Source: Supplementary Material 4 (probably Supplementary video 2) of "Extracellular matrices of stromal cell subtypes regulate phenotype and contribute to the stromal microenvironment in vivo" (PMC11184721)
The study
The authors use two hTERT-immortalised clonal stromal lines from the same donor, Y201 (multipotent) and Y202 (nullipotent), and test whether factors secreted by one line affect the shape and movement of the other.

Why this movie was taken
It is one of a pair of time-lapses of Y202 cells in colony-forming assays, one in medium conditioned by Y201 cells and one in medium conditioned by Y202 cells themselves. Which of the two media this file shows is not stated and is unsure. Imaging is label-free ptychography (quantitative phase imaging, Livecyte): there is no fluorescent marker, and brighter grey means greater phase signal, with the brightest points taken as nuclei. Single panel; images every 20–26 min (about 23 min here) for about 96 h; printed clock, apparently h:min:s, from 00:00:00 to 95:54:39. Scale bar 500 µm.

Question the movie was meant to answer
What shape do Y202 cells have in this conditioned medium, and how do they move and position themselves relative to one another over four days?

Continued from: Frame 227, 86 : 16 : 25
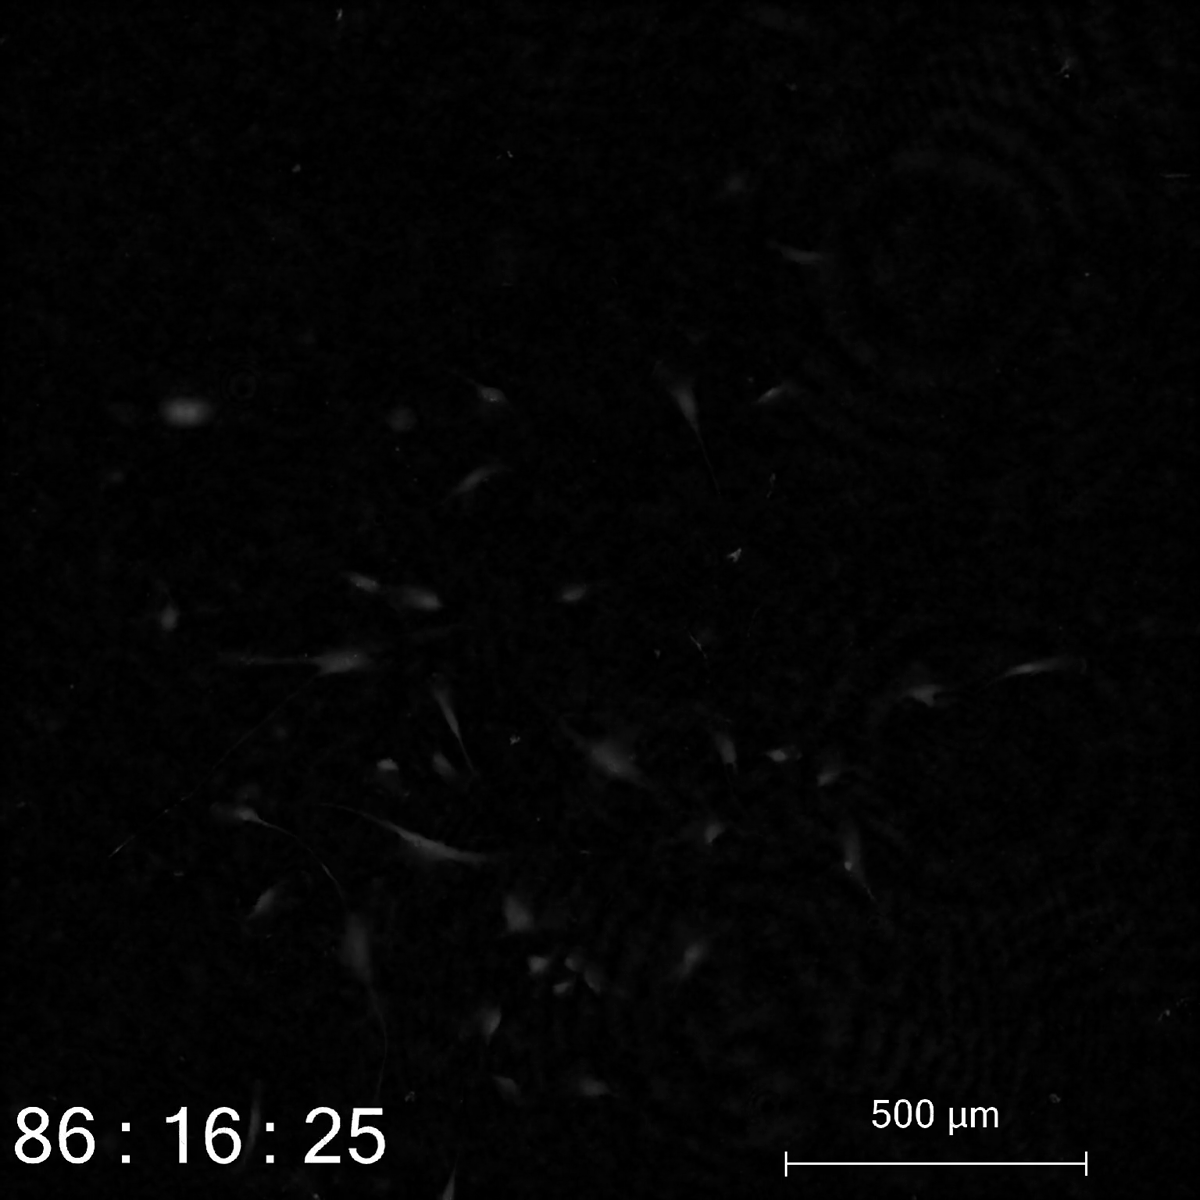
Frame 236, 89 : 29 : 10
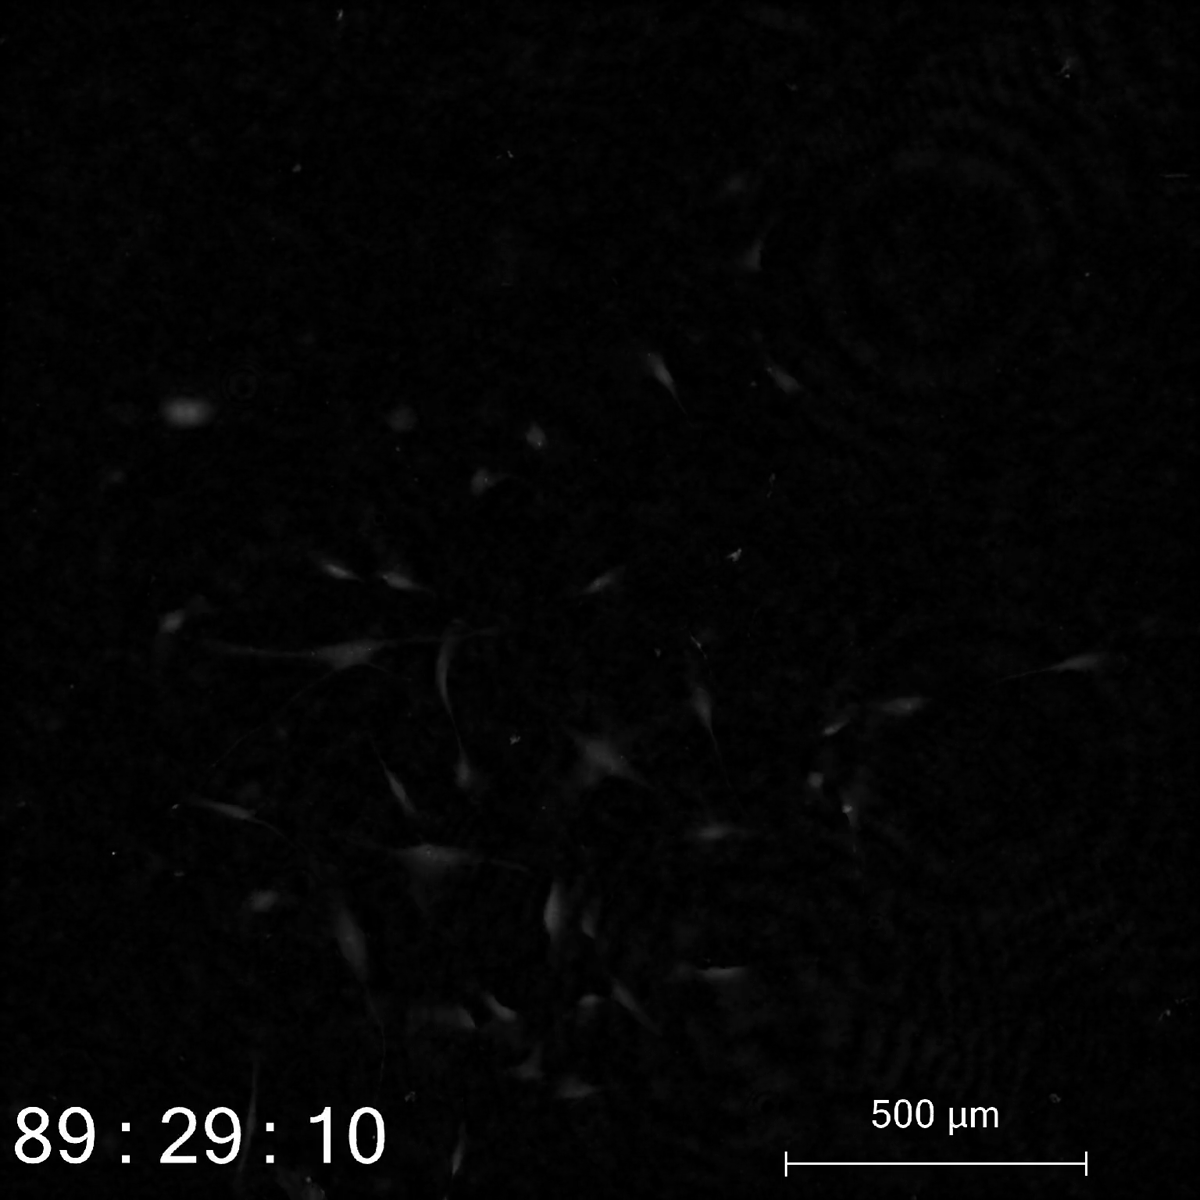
The Y202 colony is between division bursts: no new rounding or doublet is resolved, the count holds near 36, and one more body appears at the lower edge, probably crawling into view.

The clustered lower four disperse as they respread, reaching roughly 200 µm across by 89:29. One moves up beside the broad cell above, which meanwhile shifts about 50 µm toward it. Clustering is again transient, with contacts exchanged rather than kept.

The far-left cell's tail gives way between 86:16 and 86:44, after many hours of anchorage. The thread, continuous to its old tip at 86:16, breaks within one frame, leaving a speck at the tip and a fragment farther in, and its free end then recoils toward the cell. Specks left in place point to the thread tearing under tension rather than the tip peeling cleanly off. The cell stays stretched between two opposing processes.

The long fan-fronted cell does not complete its apparent polarity reversal; it broadens sideways while keeping a process at each end. The left-hand cell drawn along the lower-left thread shortens and backs away, so any contact guidance was brief. The broad central cell remains single and in place.

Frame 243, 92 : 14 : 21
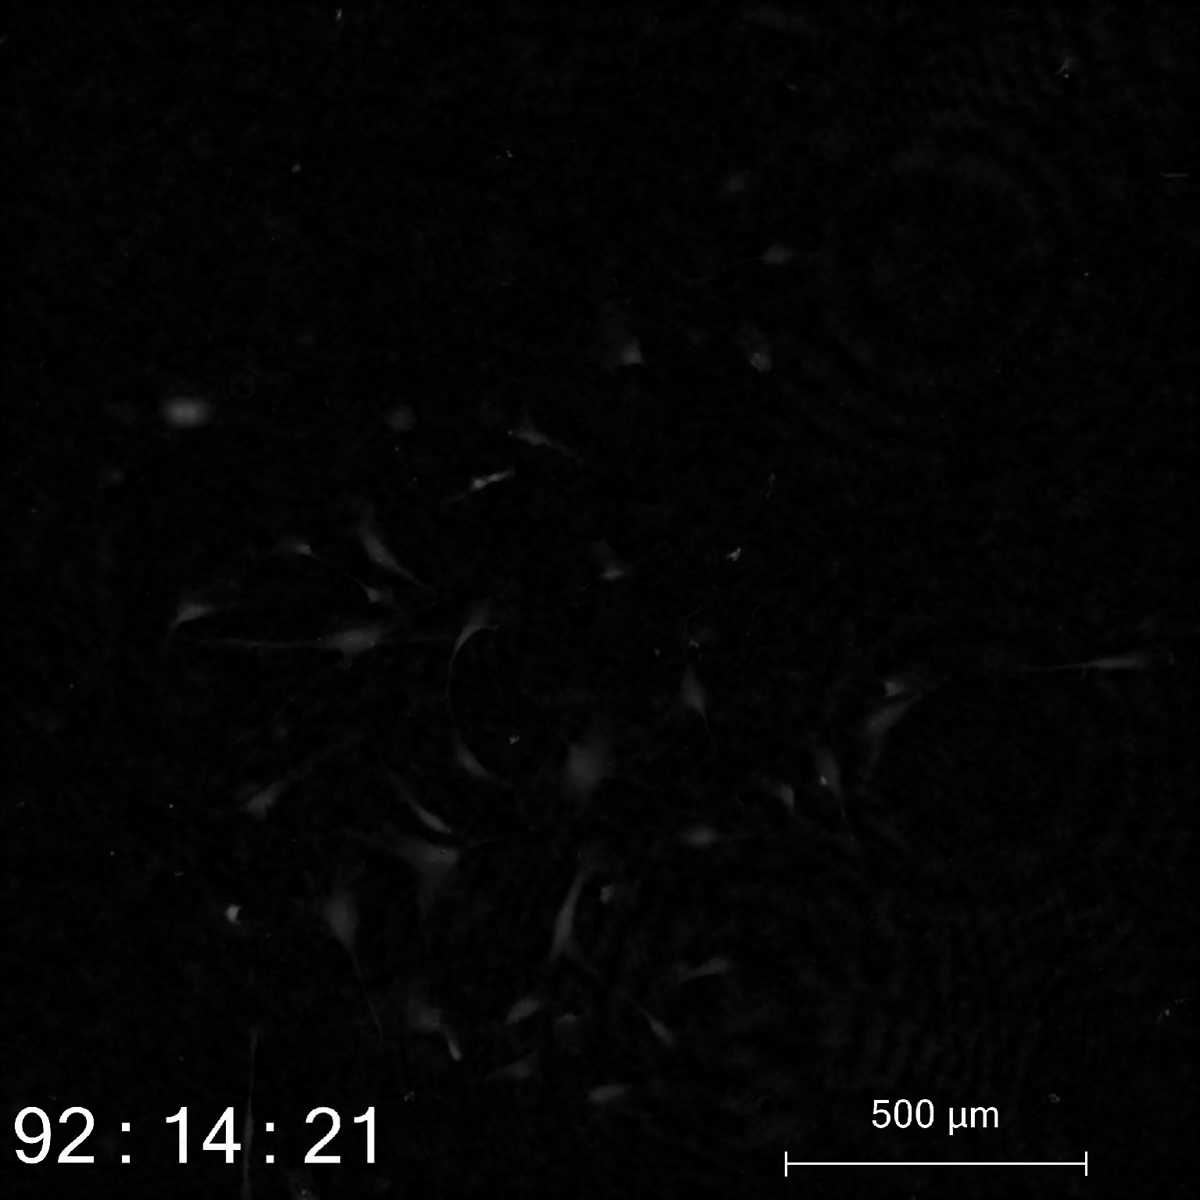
The Y202 colony resumes division on its upper-left side, rising from about 36 bodies to 38. One of two cells lying nearly end to end is a dense sphere by 89:56 and two respreading daughters by 90:24, now about 150 µm apart. A cell farther up is an intensely dense sphere at 91:46 and a doublet stretched in line by 92:14. Rounding and splitting fit within about an hour, whereas dispersal takes hours.

A lower-left cell condenses more gradually into a compact body by 92:14, so mitosis or retraction remains possible. The small spindle above the fan-fronted cell was only retracting: it is compact at 91:19, then elongates again without dividing.

A cell near the lower edge crawls about 170 µm up into the lower group, roughly 60 µm/h, slowing as it arrives, so cells migrate inward as well as outward. Two right-hand cells meet. The broad central cell draws in its arms but remains single and nearly in place.

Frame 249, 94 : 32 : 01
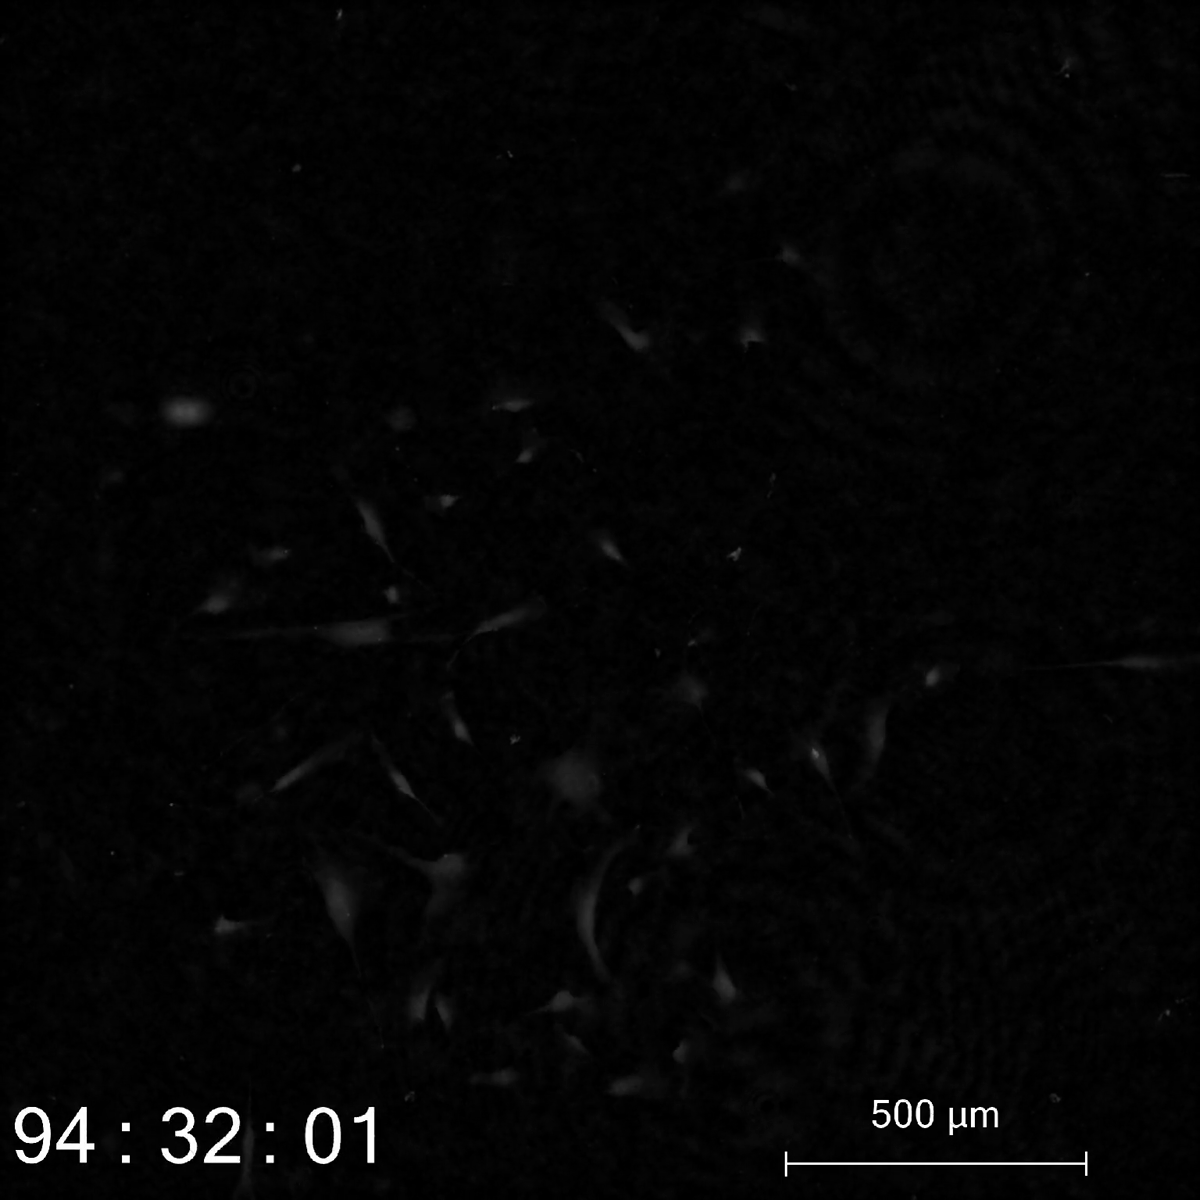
The Y202 colony is between division bursts: no new division is clear, and the count holds near 38. The upper-left doublet completes its division slowly. Its daughters stretch end to end on a thinning strand and are already about 110 µm apart at 93:36, when they are still joined; the strand is gone by about 94:04, and they lie about 150 µm apart by 94:32. They thus pull apart steadily for some two hours while linked, with no jump when the link gives way, so separation here is driven by crawling rather than by release of the strand. The lower-left compact cell only retracted, since it sends out a tapered process again without yielding a pair. A small left-hand cell is now compact, for either reason.

Contacts and tails turn over. The two right-hand cells that met are well apart again. Left of centre, a cell's long curved tail shortens as its body straightens and advances, while the neighbour at the tail's far end crawls about 70 µm the same way, perhaps guided by it. A left-hand cell lengthens to a spindle as a lower one bends into a roughly 250 µm crescent, again without division. The broad central cell remains single and nearly in place.

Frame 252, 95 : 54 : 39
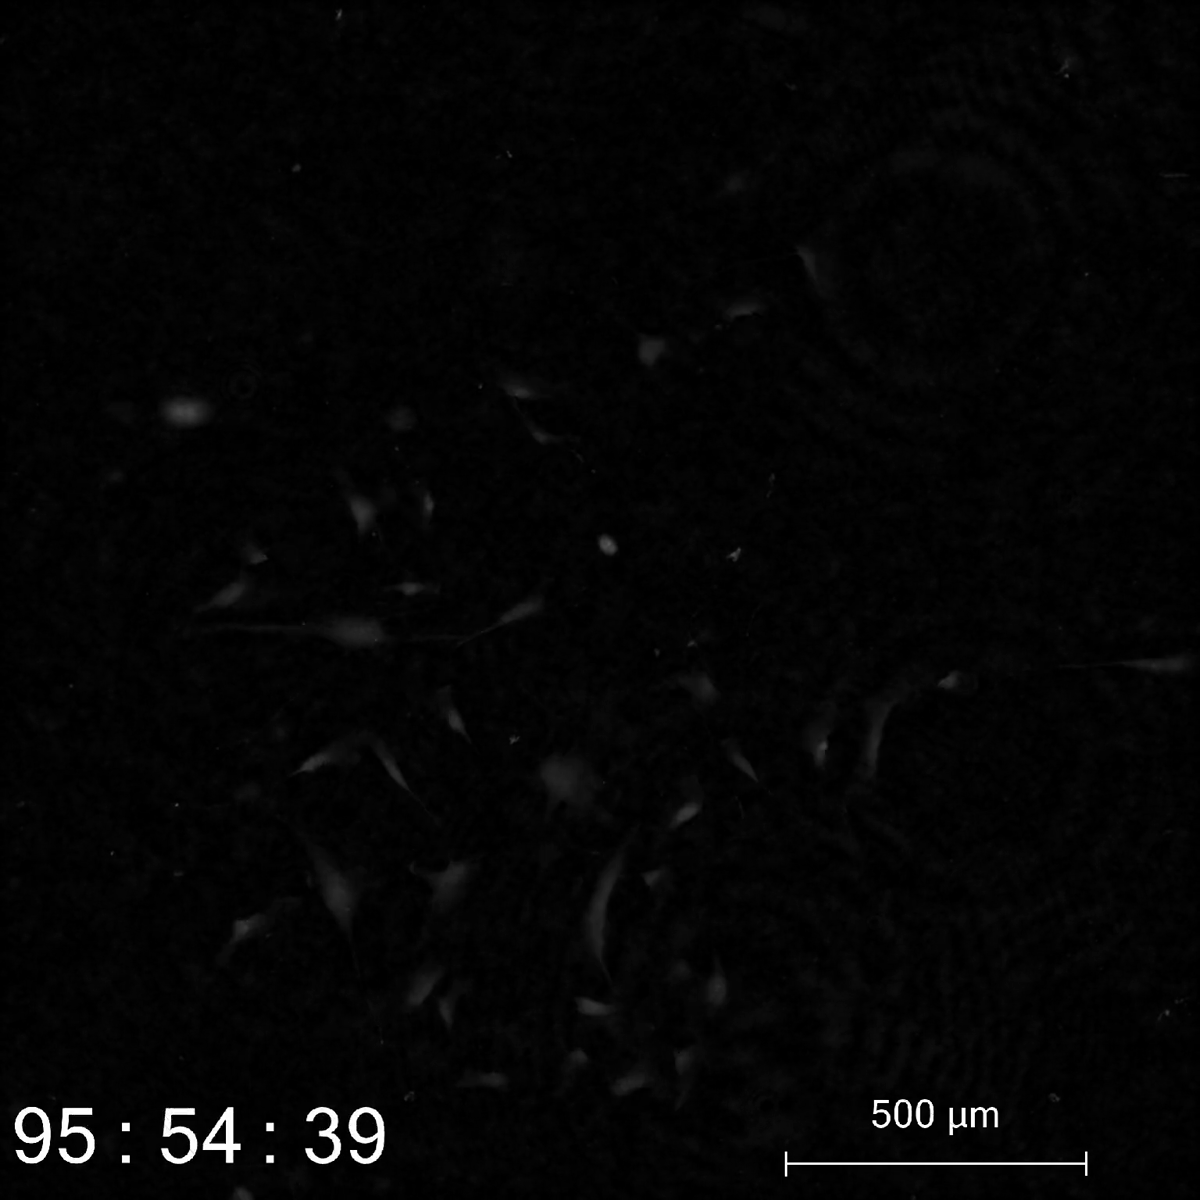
The Y202 colony ends still cycling and open. One cell above the centre gathers from a spindle into a smooth, strongly phase-dense body by 95:54, probably entering mitosis. No division completes, so the count stays near 38. The compact left-hand cell was only retracting: by 95:54 it is a short spindle with no sister. In the upper trio, one elongated cell becomes compact as another stretches. The right-edge cell draws in about 50 µm of its thin tail, consistent with slow rear release. The broad central cell is still single and nearly in place; failed cytokinesis remains unproven.

Eight founders reaching about 38 makes just over two doublings in four days, or roughly one per 30 h after the initial lag, allowing for edge traffic. Sisters mostly separate, contacts rarely last, and spindle, broad and multi-armed forms interchange within single cells.

At the same clock time the paired Y202 colony has a similar number of cells, about 42, but they are broader, hardly elongated and packed into a colony about two-thirds as wide. The difference here is therefore in shape and spacing far more than in growth. That points to an effect of the medium, with one colony of each to judge from.

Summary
Y202 cells build a colony by alternating adhesive crawling with division. They spread by protrusion, pull free of their rear attachments, round up for mitosis, then respread as daughters. The eight founders open their tight group within about 11 h, then wander and turn back without dividing. Seven of them round up between 25:42 and 36:15, after what is probably a plating lag. Five divide, but two respread as single cells, probably after failed cytokinesis. A second wave follows at about 40–45 h, some daughters having cycled in only 12–18 h. Later divisions become staggered, with clusters around 62–65 and 68–71 h. Sisters usually crawl apart within hours, so a small group becomes an open colony more than 1.5 mm wide.

The count goes from 8 to 12 by 36 h, 19 by 48 h, about 29 by 65 h and about 38 at the end. Division slows sharply in the last day: about 11, 16 and 6 divisions fall in the second, third and fourth days. Cells rounding in the last day also carry only about half the phase signal of the first round, so early cycles may have outrun growth. Used-up medium and non-dividing cells could also contribute.

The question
Y202 cells here show no single shape: small tapered forms, spindles and multi-armed cells are common, a few are broad, and individuals switch between forms. They crawl largely independently, with typical frame-to-frame speeds near 20 µm/h, up to about 60 µm/h, and frequent reversals. They space out loosely, but contacts and temporary clusters form (86:16) and break up (89:29), so strict mutual avoidance is unlikely.

The paired movie, measured the same way, looks different. Its Y202 cells grow to a similar number (about 42) but stay rounded and broad, move at about 7 µm/h and form a compact colony with about two-thirds the radius (330 against 505 µm). Strongly elongated cells are about a fifth of those here and almost none there. Known Y202 colonies are compact with flattened, spread cells, whereas Y201 colonies are dispersed and elongated [PMC4471830]. The behaviour here is therefore the Y201-like one, and this is probably the Y201-conditioned medium. That is an inference: the file does not say, and each condition is one colony.

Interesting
The broad central cell is a founder that rounds twice, at 33:57 and 57:21, about 23 h apart. Each time it respreads alone with some 85–90% of its rounded phase signal, and at the second it carries about three times that of its dividing neighbours. It then stays single to the end. Repeated failed cytokinesis, leaving a polyploid and finally arrested cell, is the likeliest reading, though nuclei are unseen. A nuclear and tubulin reporter, with later DNA-content and senescence staining, would test this. A second founder probably fails at 29:50 yet divides at 44:31, so failure need not end cycling.

Some cells keep a long process while rounding for mitosis, and at 52:18–55:59 a daughter ends up where one lay. In other cells, retraction fibres kept through mitosis preserve a memory of interphase shape [PMC7614879]. Retained adhesions may likewise guide respreading here. The processes are fairly clear, but guidance is a guess. Live integrin and actin imaging, with laser cutting of processes, would test it.

The far-left cell's tail tip holds for many hours (71:35, 83:31) while the body crawls nearly 500 µm away, until the thread breaks between 86:16 and 86:44 and leaves specks behind. The anchoring is clear, but its cause is not. Inhibiting calpain or ROCK, with adhesion imaging, could separate slow adhesion turnover from weak contraction.

